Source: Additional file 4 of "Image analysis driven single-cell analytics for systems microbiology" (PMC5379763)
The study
The authors present BaSCA, an automated software pipeline that outlines single bacteria in time-lapse movies, tracks them and their colonies, and measures properties such as length, area and division time.

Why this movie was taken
It displays one measured property, cell length, on top of the authors' "SalPhase" test movie (label in frame: salPhase/Length). The bacteria are Salmonella enterica serotype Typhimurium, filmed by phase-contrast optical microscopy from single cells onward. No fluorescent marker is described for this movie: the colour on each cell is added by the software and codes its computed length (major axis, in µm), on a scale running through blue, whitish and red. The text does not say which end of the scale means longer, and the frames shown have no colour bar. Single panel. The original recording has 86 frames, one every 5 min; each appears to be repeated several times in this file. No clock or scale bar is visible; strain and growth conditions are not given here.

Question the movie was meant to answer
How is cell length distributed among the individual bacteria, in space and over time?

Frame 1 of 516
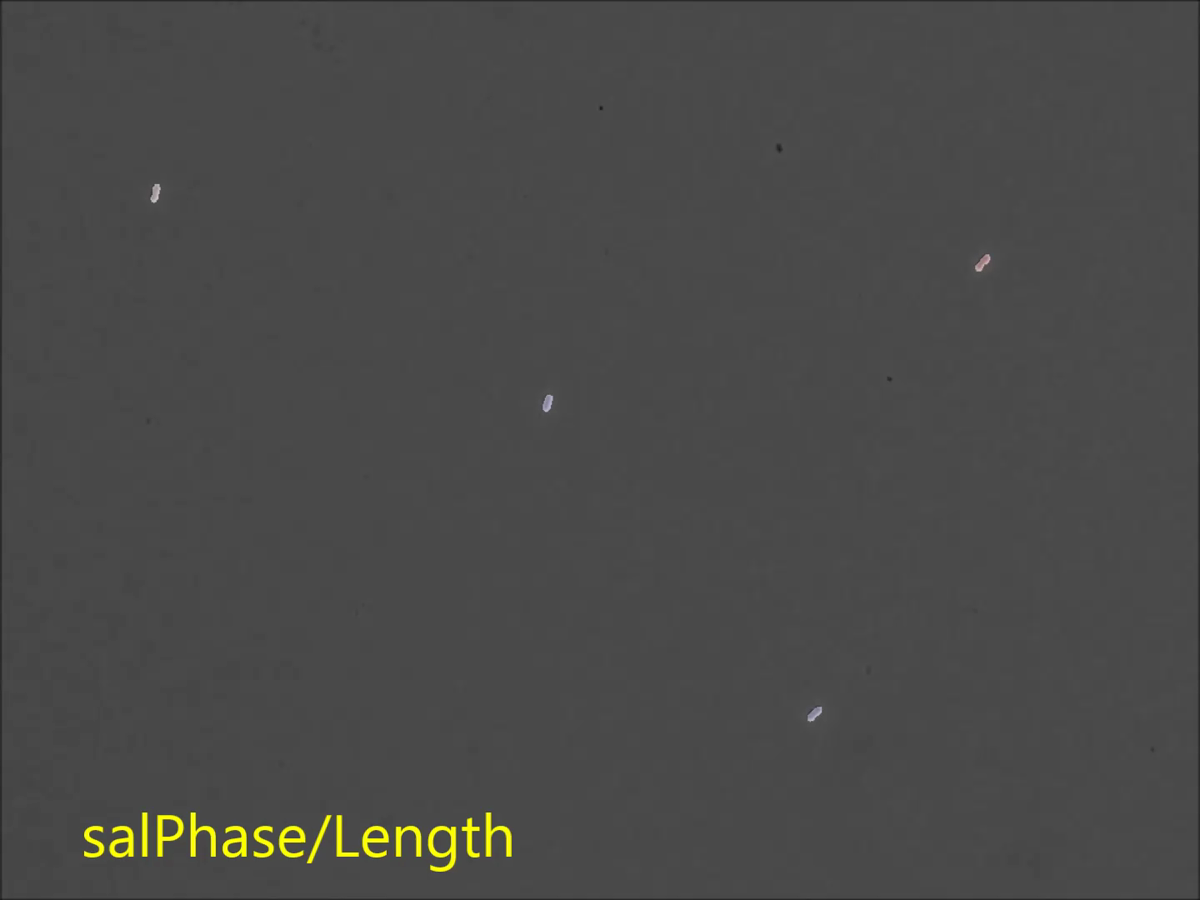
Four founder Salmonella cells, far apart and each alone, are about to start separate colonies. Each is a rod wrapped in inner membrane, a thin peptidoglycan wall and outer membrane. In Salmonella and its relative E. coli, the MreB-guided machinery inserts new wall along the cylinder, so the rod lengthens at nearly constant width while it copies its chromosome. FtsZ then assembles a ring at mid-cell, the septum pinches inward, and two daughters of about half the length separate. Length therefore reports roughly how far a cell is through its cycle, combined with its birth size and growth rate. The movie asks how that length varies between cells as the founders multiply, and whether relatives or neighbours stay alike.

The founders differ in length but none is visibly dividing. All four are short, plain rods; the slight waists on the left and right cells belong to the drawn outlines, because the cell bodies in the phase image show no constriction. The right-hand cell reads as the longest and the central one as the shortest, a spread of about a fifth, which could reflect different birth sizes or different stages of the cycle. A single frame cannot show whether any cell is growing yet or still in lag.

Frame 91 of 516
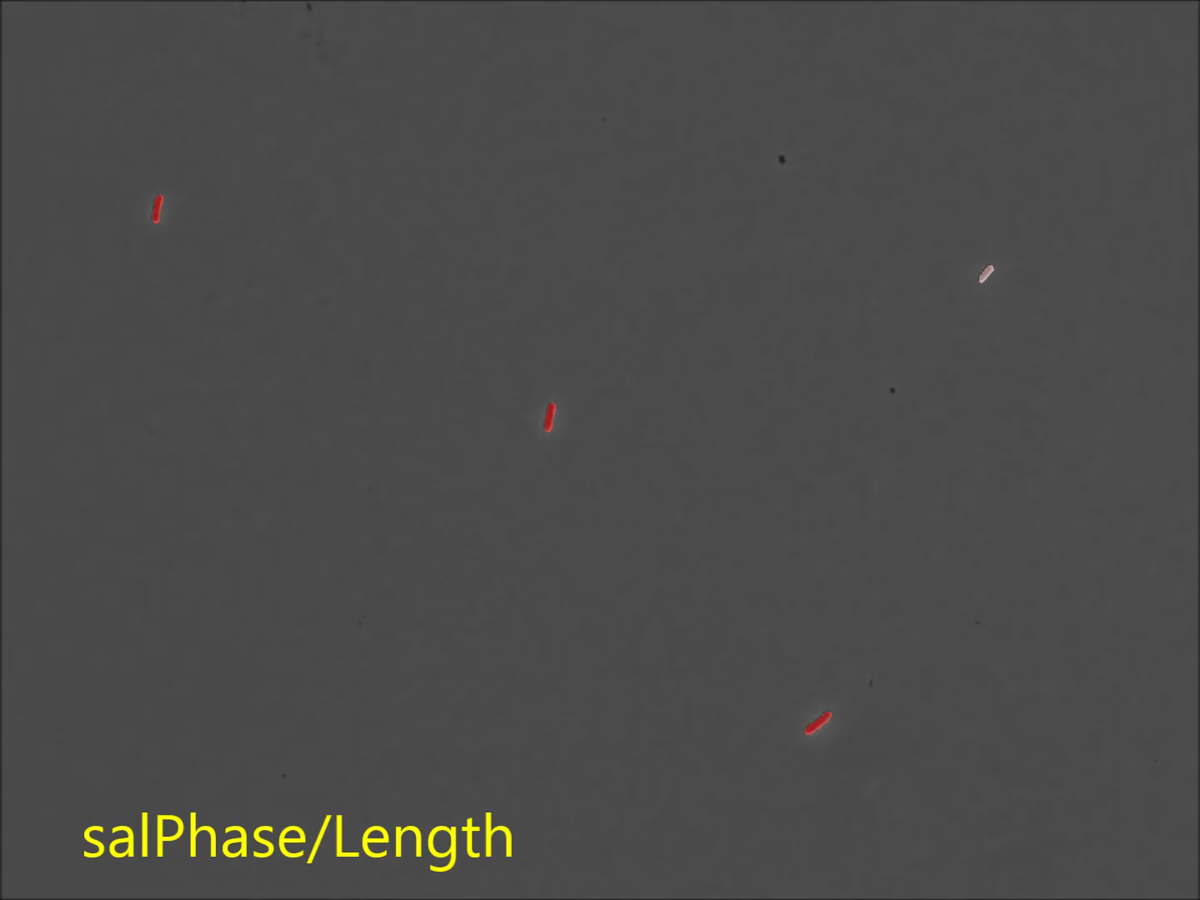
Three of the four founders have left lag and are elongating, while the right-hand one has barely grown. Over about 75 minutes (six movie frames per 5-minute recording), the left, central and lowest cells become roughly one and a half to nearly two times as long at similar width, as expected when new wall is inserted along the cylinder. The early gain is small and most comes later, which fits recovery from lag, exponential elongation, or both. None has divided, so this first cycle is long, probably because the cells must rebuild ribosomes and metabolism before committing to division.

The right-hand cell, the longest at the start, is now the shortest. It may be in prolonged lag, dormant, damaged or dead; its length alone cannot say which.

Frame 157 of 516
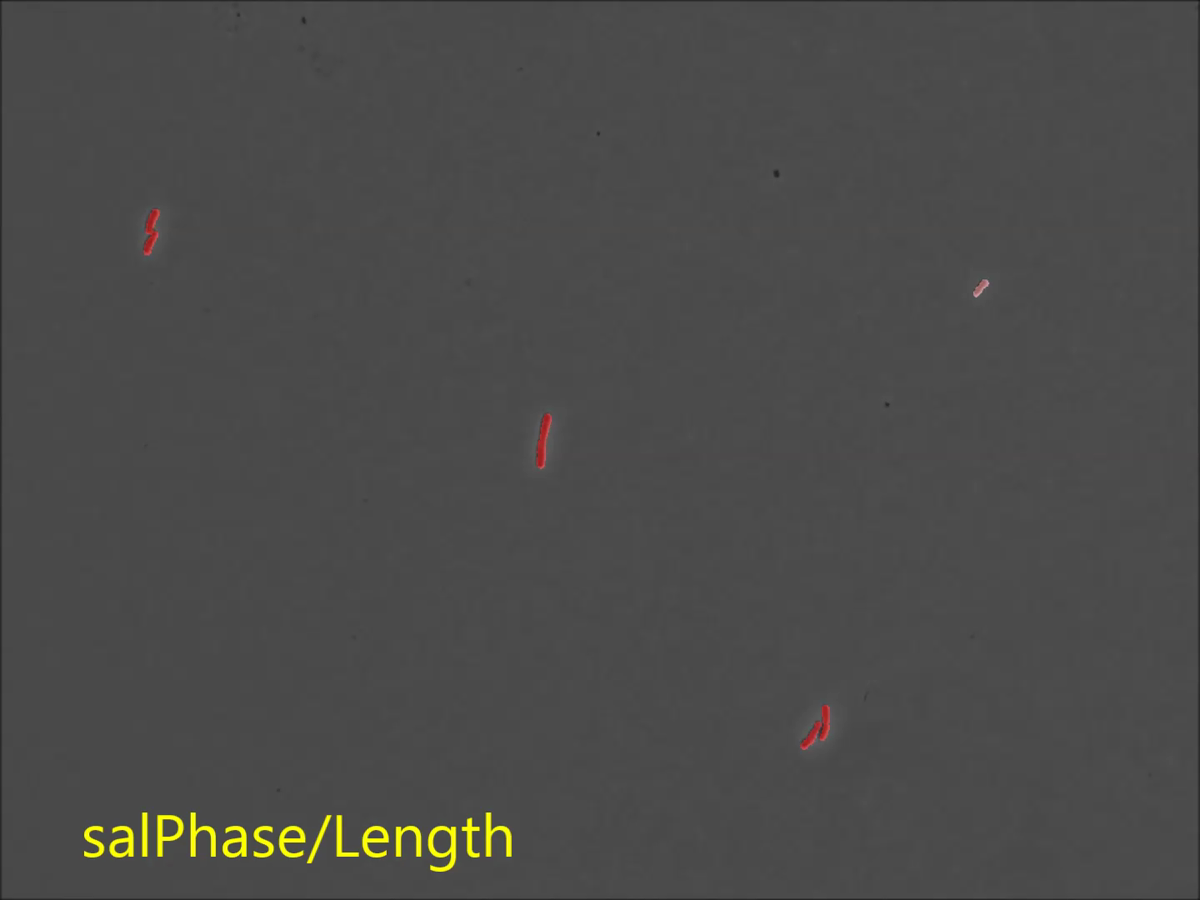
The left and lowest founders have completed their first divisions, the lowest at about 95–100 minutes and the left at about 115–120, while the central cell keeps elongating and has only begun to narrow at its middle. Over these 55 minutes the central cell nearly doubles in length. It is now longer than the left cell was when it split, so these founders do not divide at one shared length. The central cell's chromosome replication or FtsZ assembly may lag behind its growth, a common feature of cells leaving lag; the kink and narrowing that appear at mid-cell by the end suggest its septum is now forming.

After septation, amidases cut the shared peptidoglycan and free the new poles. The left daughters first lie end to end, then shift sideways; the lowest pair bends at the junction and begins to lie side by side. Continued growth against surface friction probably buckles each pair. The length readout drops in one left daughter at division, then recovers as it grows.

The right-hand cell still has hardly grown and shows no constriction.

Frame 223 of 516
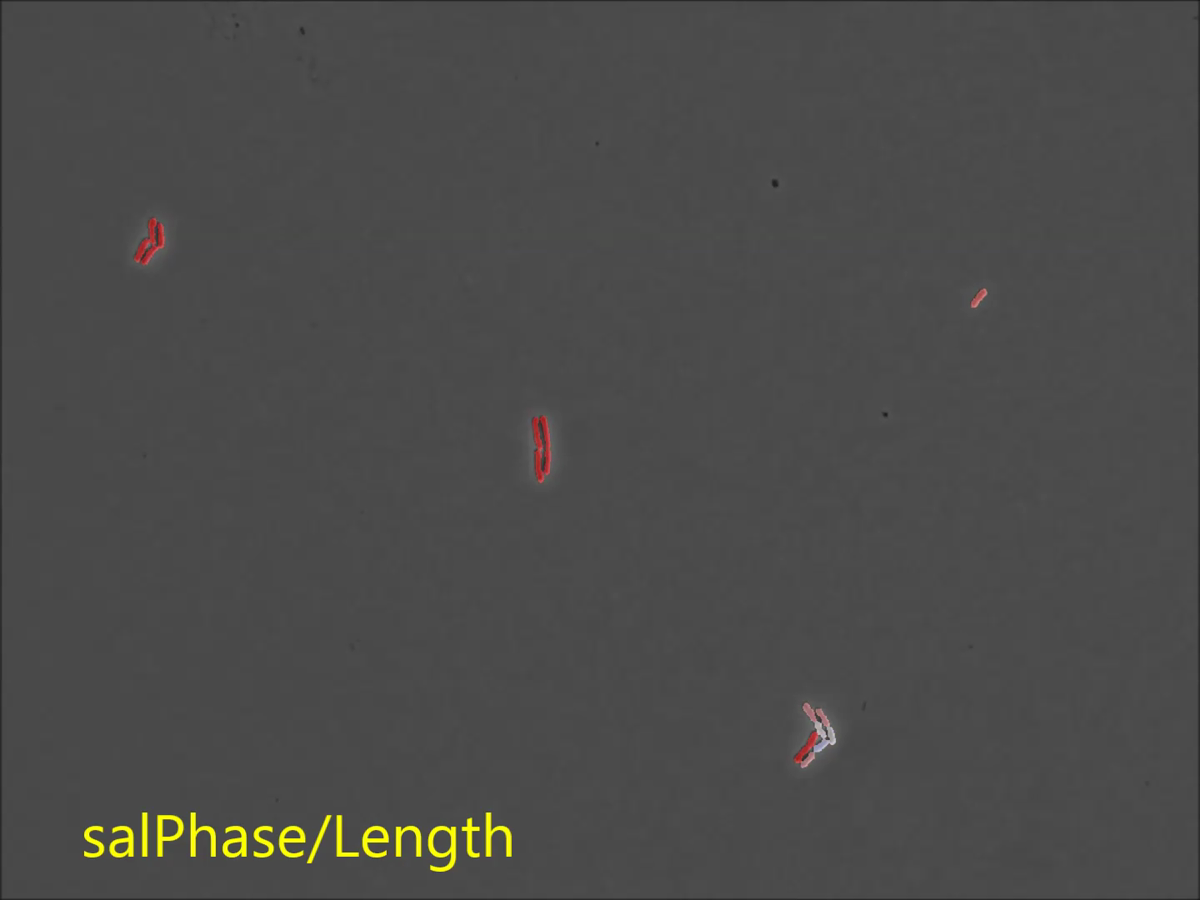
The three growing lineages have left the long first cycle and are dividing quickly, but they are not in step. In the lowest colony one daughter divides first, and its offspring divide again about 35–45 minutes later, far sooner than the founder did. The colony now has about seven cells. One long cell is still pinching in two beside its newborn relatives, so even close kin have drifted apart in timing. The left colony reaches four cells by about 160 minutes, also one sister at a time. Newborns shift the length code away from red, so red probably marks longer cells.

The central founder divided about 135–140 minutes in, so its septation was delayed rather than blocked. Its daughters slid side by side and regrew; each file now roughly matches the mother's length, with a mid-length notch suggesting septation or a finished division. This lineage remains long, perhaps because birth size is inherited and corrected only over several generations, as in the E. coli "adder".

The right-hand cell has lengthened by roughly 15% since the start, at unchanged width, and its readout drifts unevenly toward red, making very slow growth or a slow exit from lag more likely than death.

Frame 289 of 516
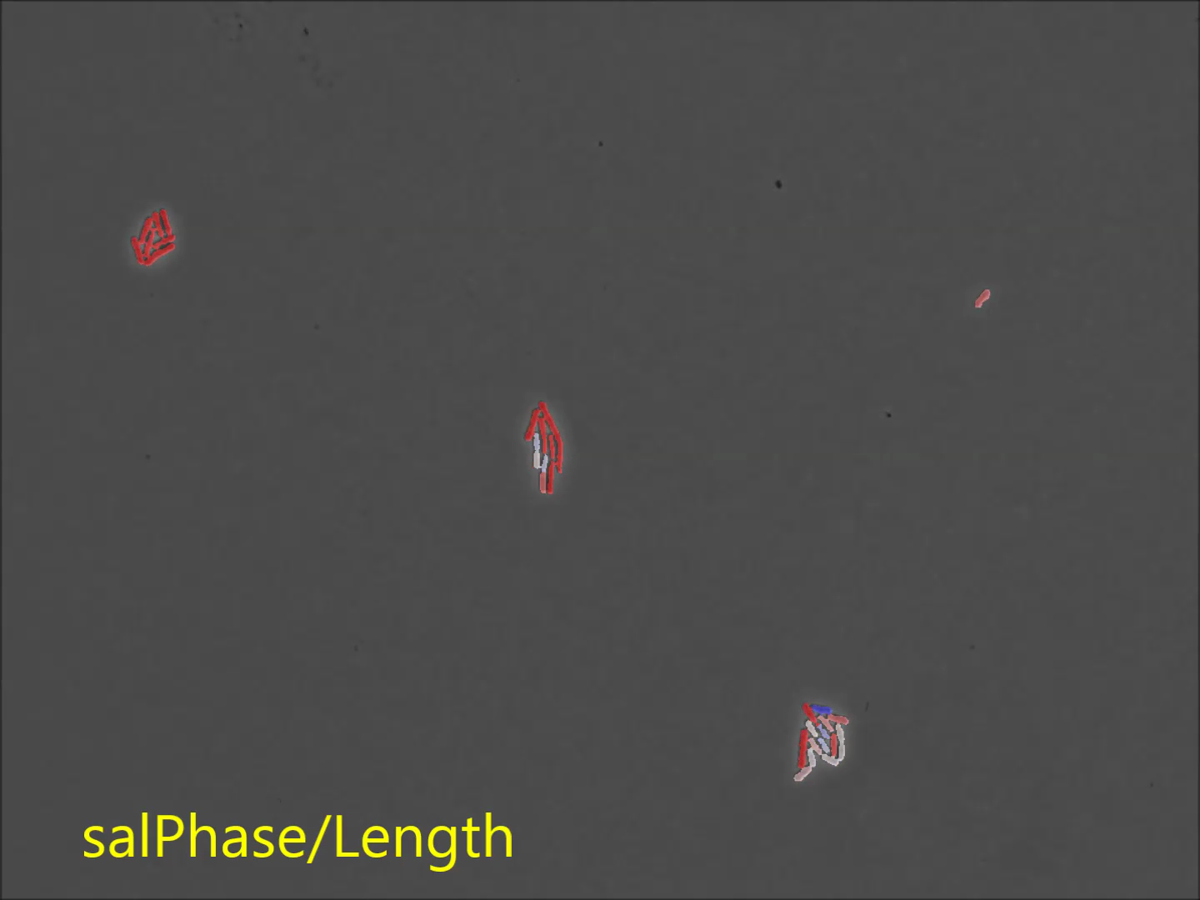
The three growing lineages keep alternating elongation with division, and the lowest colony now does so in a partly synchronous wave. Its cells regrow for about 30 minutes until nearly all read as long. One or two then divide first, most others follow within about 10 minutes, and the length code shifts away from red as daughters inherit roughly half-lengths. That leaves about a dozen or more cells, with a few long stragglers. Shared birth times probably keep relatives loosely aligned, while variation in growth and division size blurs the timing.

The left colony staggers its divisions over about 20–25 minutes and reaches seven cells rather than eight, because one granddaughter of the founder, on the lower right flank, skips the round. It was born at about 160 minutes and keeps elongating without dividing while its kin split and regrow. The central lineage completes divisions midway along its files; its cells then lengthen and splay apart, and another short pair has just appeared. Growth in crowded files probably pushes neighbours sideways.

The right-hand cell shows no sustained elongation, which weakens my suggestion that it was leaving lag; dormancy or damage remain possible.

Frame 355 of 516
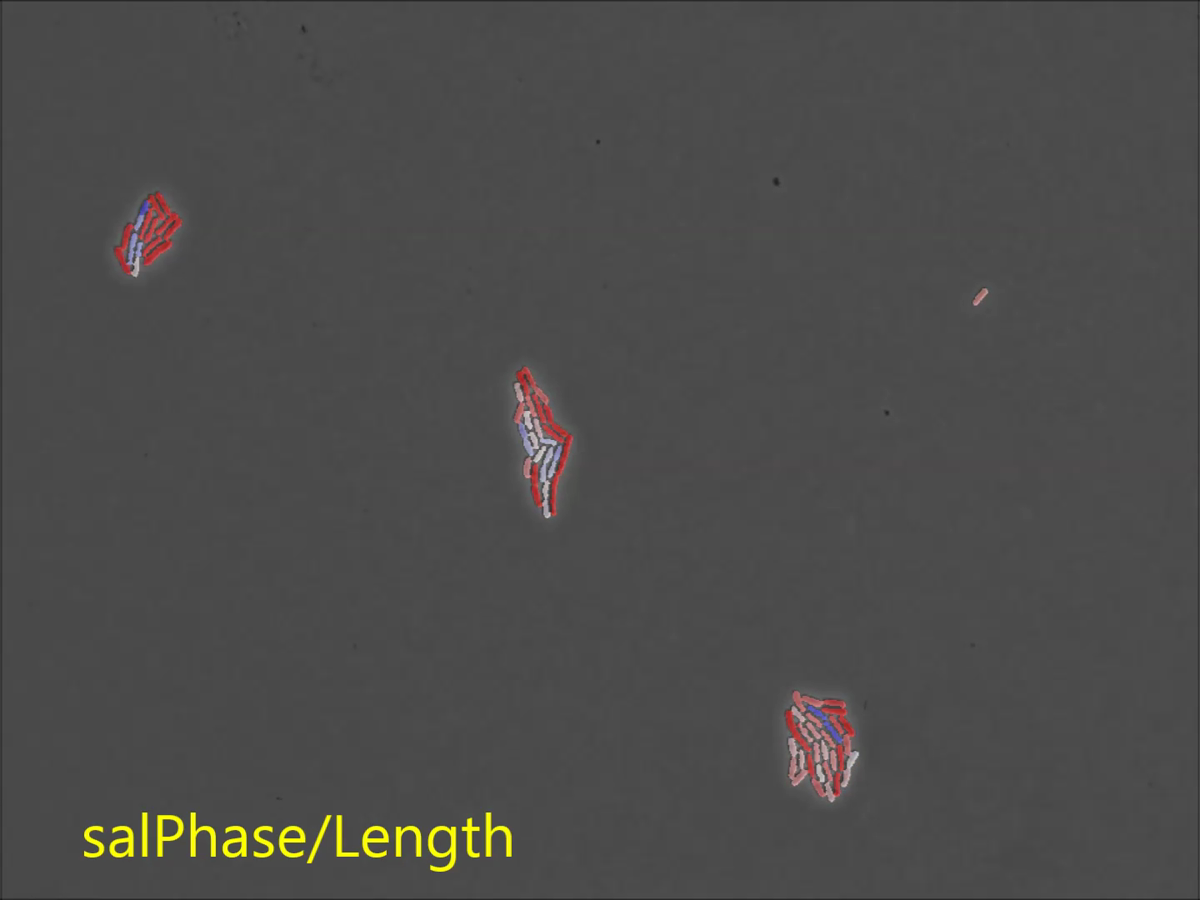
Relatives in the lowest colony are dividing in a patch that spreads, so length is now patterned in space as well as time. Its cells first regrow until nearly all read as long; shorter daughters then appear along the right flank, and about 20 minutes later across most of the colony, before elongation resumes. Neighbours are mostly close kin with similar birth times, so inherited timing probably explains this better than a signal passing between cells.

The left colony divides over roughly 10–15 minutes, regrows, and some 35 minutes later shows short daughters along one flank, consistent with cycles of about 40 minutes. Its cycling cells are tightening their timing, but the long cell on the lower right flank has now missed a second round. It stopped lengthening at about 250 minutes and stays undivided while its neighbours multiply, so it has probably left the cycle; a septation failure, damage or dormancy could each do this.

The central colony divides in patches, then its files fold into a sharp elbow. Elongation against surface friction probably compresses them until they buckle at pole-to-pole junctions, where the chain is weakest.

The right-hand cell still has not grown or divided, so it remains non-proliferating while its neighbours complete several cycles.

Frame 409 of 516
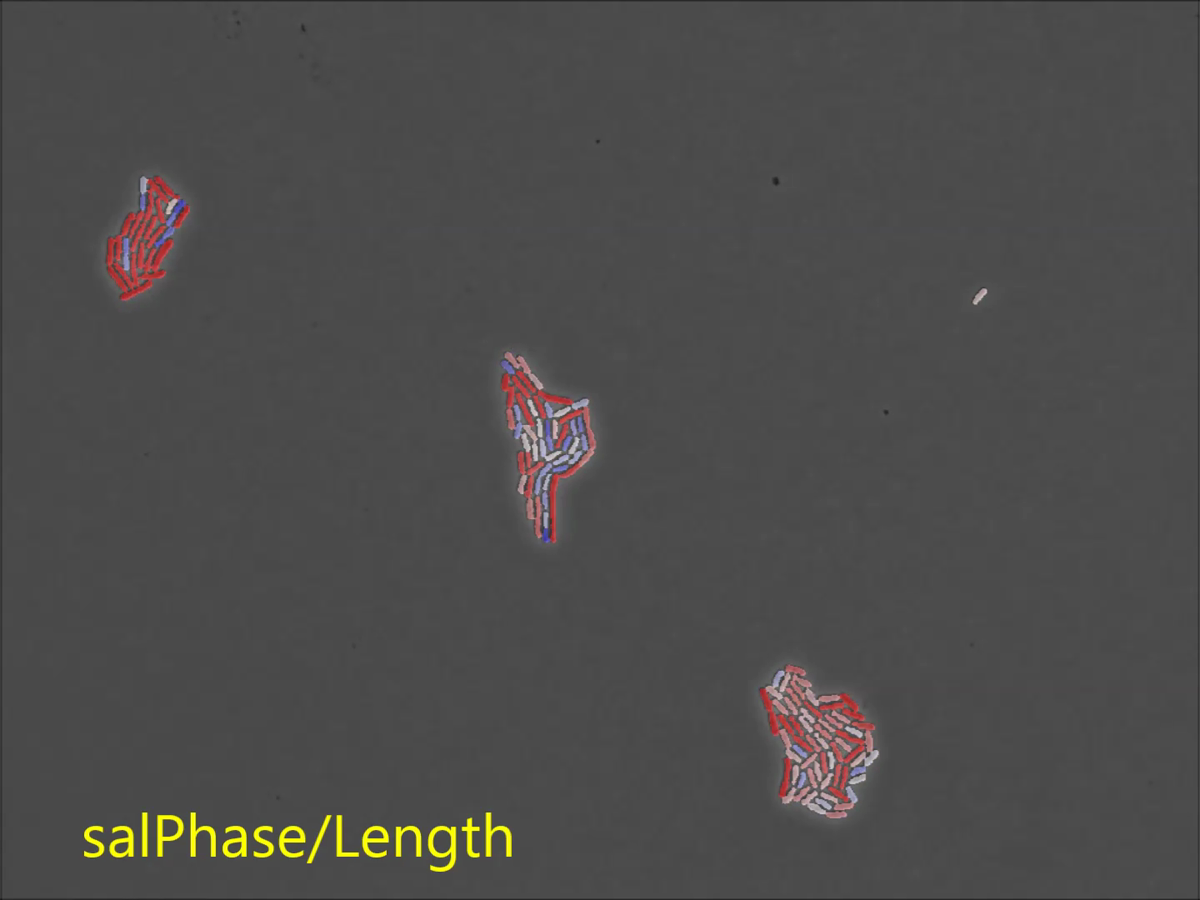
The three lineages keep doubling with no visible slowdown, each colony doubling its area about every 45–50 minutes, so nutrients still seem to reach crowded cells. In the lowest colony, cells regrow until most read as long, then divide over roughly 20–25 minutes. Short daughters gather first toward the right side and lower tip, while the left edge holds the last long cells. The right side also led the previous wave, which favours inherited timing, although a lasting local growth difference could do the same. The daughters then elongate again, more mixed in length than before.

The left colony divides broadly within about 15 minutes, regrows and starts another round, some 40–45 minutes after the last. The long cell on its lower right flank again neither grows nor divides.

In the central colony, cells inside the elbow divide while the outer file stays long, then short cells appear there too. The elbow swells into a rounded bulge, probably because interior growth pushes the outer files outward.

The right-hand cell still does not grow.

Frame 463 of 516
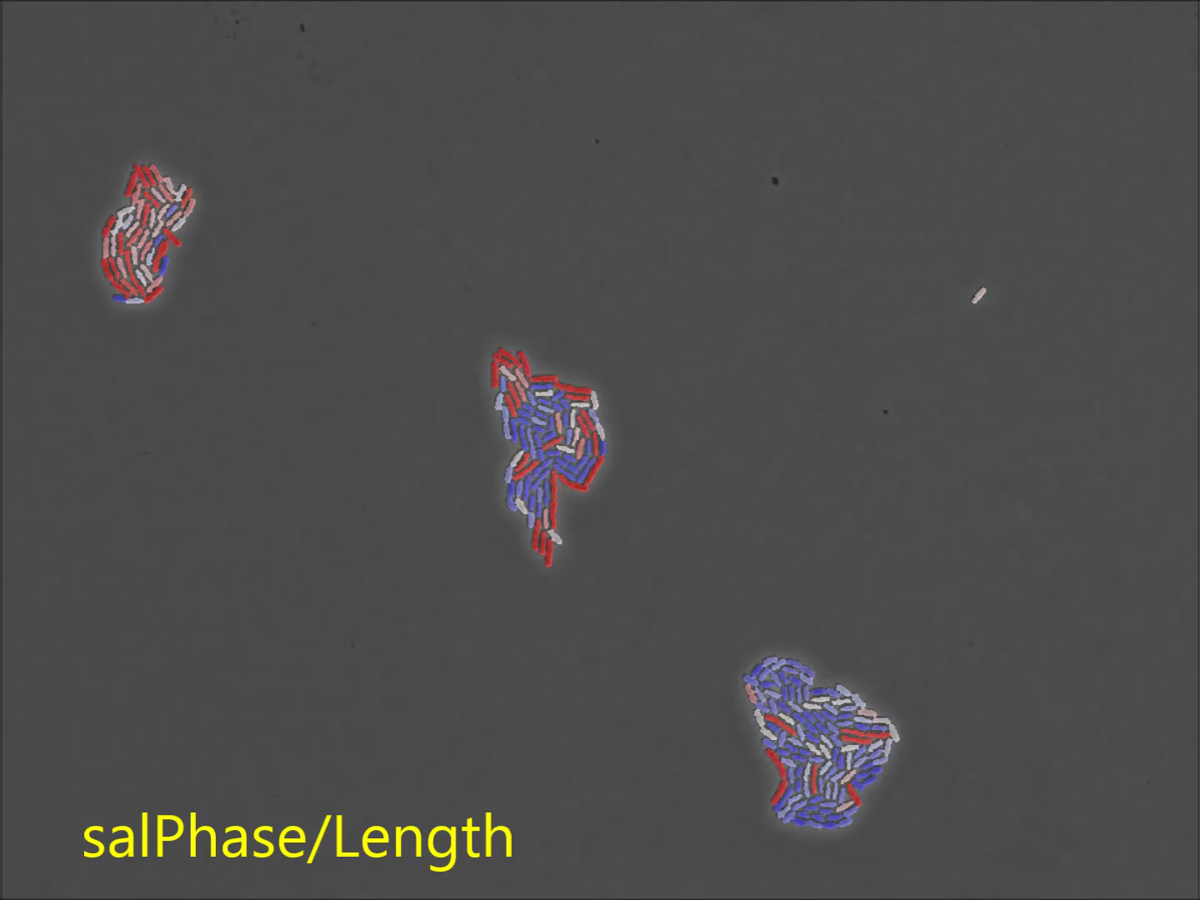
All three growing colonies nearly stop expanding together at about 355–365 minutes, then recover. Their area growth falls from about 0.9 to about 0.2 per hour within 10–15 minutes and climbs back to about 0.7 by the end. The small left colony slows as much as the crowded ones, so a change across the whole field, such as temperature, medium or stress, is likelier than local starvation; the movie does not report which.

Septation carries on through the slowdown, so cells halve without regrowing and daughters are unusually short. Modelling of bacteria in nutrient downshift likewise predicts that division is favoured over growth (PMC10163005). In the lowest colony most cells read as long first; short daughters then appear in a diagonal band through the interior, most of the colony follows between about 360 and 375 minutes, and the upper lobe and parts of the rim divide last. The right side no longer clearly leads, which weakens my idea of a lasting growth advantage there.

The left colony divides mainly within about 15 minutes, stays short through the slowdown, then many daughters regrow. In the central colony, cells inside the bulge and along its left flank divide, while the upper tip, outer file and lower tail lag.

The right-hand cell's readout flickers without sustained growth.

